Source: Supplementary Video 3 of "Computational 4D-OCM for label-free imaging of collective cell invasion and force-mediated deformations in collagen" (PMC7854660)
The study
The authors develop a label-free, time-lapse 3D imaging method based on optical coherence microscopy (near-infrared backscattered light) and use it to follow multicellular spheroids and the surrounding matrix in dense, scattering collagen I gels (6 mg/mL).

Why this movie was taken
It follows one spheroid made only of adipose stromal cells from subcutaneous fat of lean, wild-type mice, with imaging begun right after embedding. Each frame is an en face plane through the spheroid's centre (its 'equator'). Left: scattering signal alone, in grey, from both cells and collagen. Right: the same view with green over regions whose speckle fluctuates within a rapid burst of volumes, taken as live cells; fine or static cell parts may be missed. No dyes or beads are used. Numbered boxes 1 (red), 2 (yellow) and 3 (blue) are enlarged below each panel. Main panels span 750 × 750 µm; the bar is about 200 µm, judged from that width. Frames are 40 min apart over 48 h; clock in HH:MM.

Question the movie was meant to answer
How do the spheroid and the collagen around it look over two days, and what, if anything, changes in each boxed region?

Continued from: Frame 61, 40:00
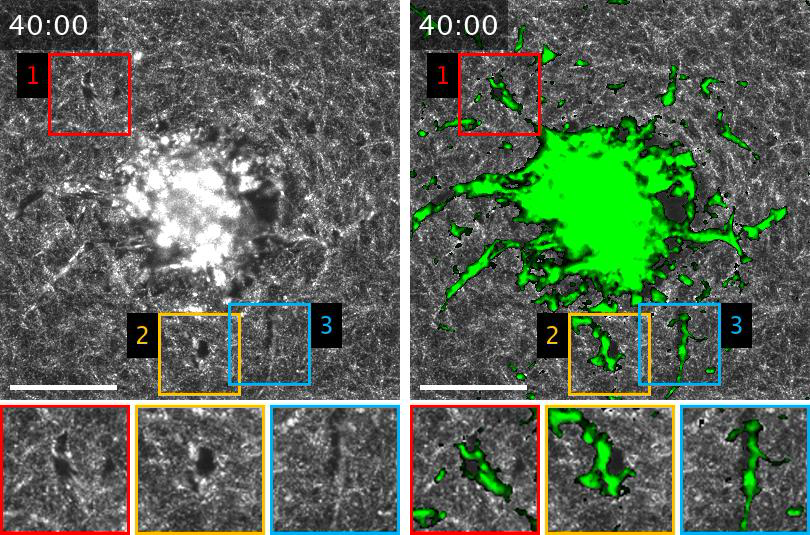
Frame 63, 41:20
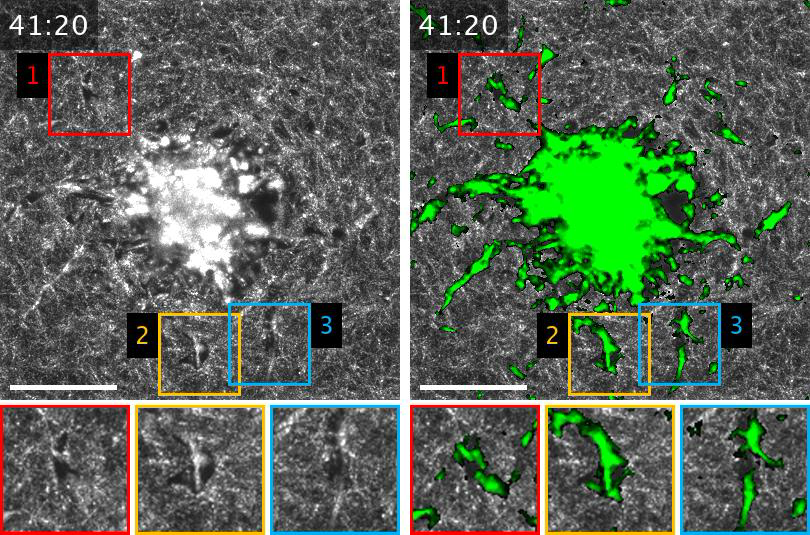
The stromal cells keep reshaping around anchored positions, and some processes break without their far ends advancing. In box 2, the cell begins refilling the dark void by 40:40. By 41:20 a bright, live strand crosses the site, flanked by dark lobes with fine fibres fanning from its ends, and live signal links it continuously toward the spheroid. A contractile cell pulling fibres across a space it occupies would fit, but so would one spread cell with a strongly scattering ridge and a quiet, low-scattering interior.

In box 3, the process breaks mid-length from 40:40, and a darker, motion-negative spot marks the break. The narrow dark track still runs from that spot toward the spheroid, so space along the process may be staying open where the live strand has moved aside. Box 1's cell shrinks around its persisting dark spot.

Opposite the gapped flank, the upper process stays cut off from its outer segment. On the gapped flank, the forked end of the process is lost while a rod-like live segment stays beyond it, consistent with retraction or a shift out of plane. The flank hole persists.

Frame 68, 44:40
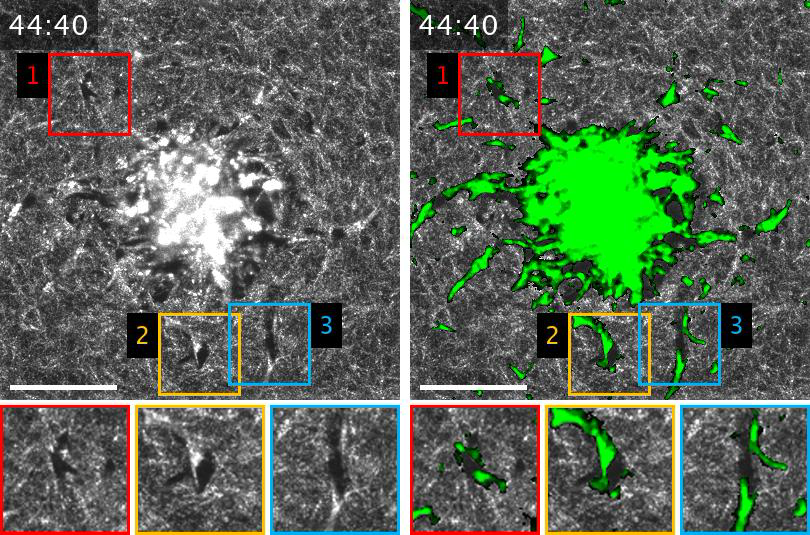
The stromal cells appear to be opening space along their own paths, most clearly in box 3. There the dark spot in the broken process lengthens by 42:40 and forms a sharp-edged track roughly 15 by 90 µm by 44:40. Its middle is motion-negative, while the live strand nearer the spheroid curves off to one side and the outer live segment stays anchored and thickens. Bright lines converge on that segment in a Y by 44:00, probably fibres pulled toward a contractile cell. Because the track lies along the former process and persists for hours, it supports a channel made by pushing or proteolysis.

Box 2's void also persists, its larger lobe sharpening as the cell's bright strand shrinks to a wedge. Both spaces scatter as little as the gap beside the core. Similar dark pockets have multiplied in the gel within about 150 µm of the spheroid since 38:00, but not farther out, so they follow the invading cells. Box 1's dark space is branched and cell-shaped, with live signal mainly at its ends, so quiet, low-scattering cell interior still competes there.

Along the lower margin, live cells ring a new, persistent dark pocket. The flank hole narrows and reopens, then narrows again as another opens beside it, so it changes size without closing.

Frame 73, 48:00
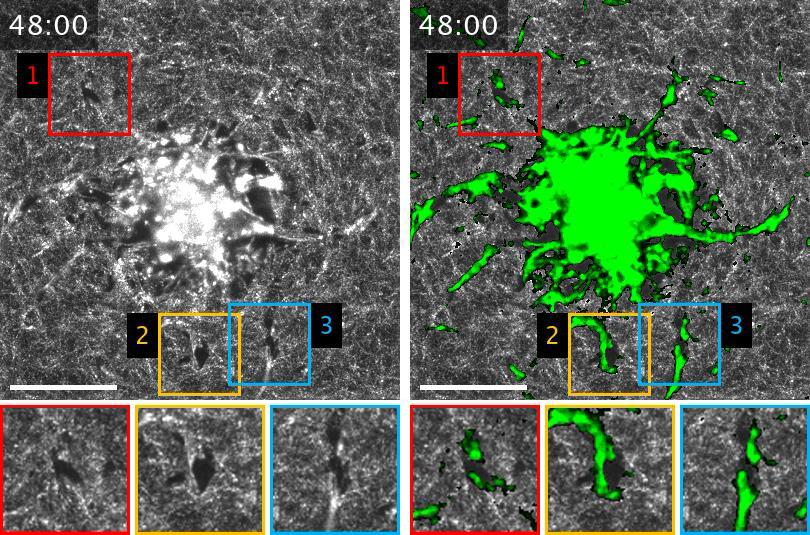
The stromal cells end the recording still anchored and re-using the spaces beside them. In box 3, the outer live segment grows back along the dark track from 45:20 and meets the spheroid-side strand at 47:20. The track only partly fills, which fits a cell re-entering a path it had opened. At 48:00 the link is broken again and smaller dark patches remain. Box 2's void persists at roughly 20 by 40 µm beside a thin live cell, still the best candidate for displaced or digested collagen. Box 1's dark space roughly doubles by 47:20 where the cell body used to be, while its live signal shrinks. A withdrawing cell that leaves its outline in the collagen would fit, as would a quiet, low-scattering interior.

The flank hole widens again by 46:00, and an upper process reaches the margin by 47:20. Most other changes, including the long flank process joining its outer segment, appear together at 48:00, so a plane shift may contribute; the voids in boxes 1 and 2 survive it.

Over two days, a compact ball has become a star-shaped invasive cluster. It has drawn the nearest collagen inward by only 2–3 µm, fading to under 1 µm beyond 200 µm, most of it in the first day.

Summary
Adipose stromal cells are fibroblast-like: in other collagen gels they grip fibrils through integrins, pull with actomyosin, and can open space with proteases. Here they began as a compact ball about 300 µm across (00:00). By 06:00 the surface cells had sent out short spikes and the collagen around them was already creeping inward; by 12:00 processes ringed the margin. From 08:00–10:00, dark gaps opened just inside the margin, probably because the core contracted while anchored outer cells held position. Gaps under the upper rim opened and closed, whereas the largest, on one flank, changed size but remained until 48:00.

Separate live cells appeared in boxes 1 and 2 between 13:20 and 17:20, probably having crawled in from another plane, and then reshaped almost in place. A process entered box 3 from 18:00–20:40. Long processes detached and reconnected: the tip of one stayed near 180–200 µm from the original margin, while another advanced from about 145 µm (23:20) to 225 µm (37:20). Dark spaces appeared beside these cells from 30:40 (box 1), 35:20 (box 2) and 40:00 (box 3). By 48:00 the ball had become a star-shaped invasive cluster.

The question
The movie answers this clearly for the cells and partly for the collagen. The compact spheroid (00:00) sends out processes and develops internal gaps (20:40–31:20), then stays star-shaped to 48:00. The gel is drawn inward, but only slightly: near the spheroid by about 0.7 µm at 06:00, 2 µm at 17:20 and 2–3 µm by the end, and by less than 1 µm beyond 200 µm. The fall-off with distance points to cell traction; fibroblast spheroids elsewhere also pull inward from embedding (PMC13738475). Each box goes from plain mesh to a bright live cell or process, then to a dark, motion-negative space beside or along it. Box 2 is the best example (36:00, 48:00), box 3's track next (44:40), and box 1 is more ambiguous. These spaces scatter as little as the gap beside the core, and similar pockets multiply near the spheroid after 38:00 but not far away, which favours matrix opened by cells. One plane and no matrix-specific label cannot separate digestion, pushing and quiet cell interior.

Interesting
First, box 3's dark track lengthens along a former process (42:40–44:40), then partly fills as a live strand returns (45:20–47:20). The cell may reuse a path it opened. I am moderately confident of the reuse, less so of proteolysis, although in other dense collagen gels tumour-cell invasion depended strongly on collagen degradation (PMC10753497). Membrane-labelled cells, a cleaved-collagen probe and an MMP inhibitor would test it.

Second, the box 1 cell scatters strongly at 20:40 but weakly by 48:00, while some motion signal persists; box 2's fades less. The cells may have thinned or largely left this plane. Confidence is low, since focus may have shifted. Full 3D volumes with fluorescent cells and collagen would decide.

Third, the inward gel shift builds mostly in the first day and then slows, just as processes and free cells multiply. Contraction of the whole ball may give way to local pulling by scattered cells. I am fairly confident of the time course, less so of the cause. Gaps also open on one flank of another spheroid in the same study, so they are not unique to this one. Blebbistatin or ROCK inhibition should reduce both shift and gaps, and a fluid tracer would test whether the gaps are fluid-filled.

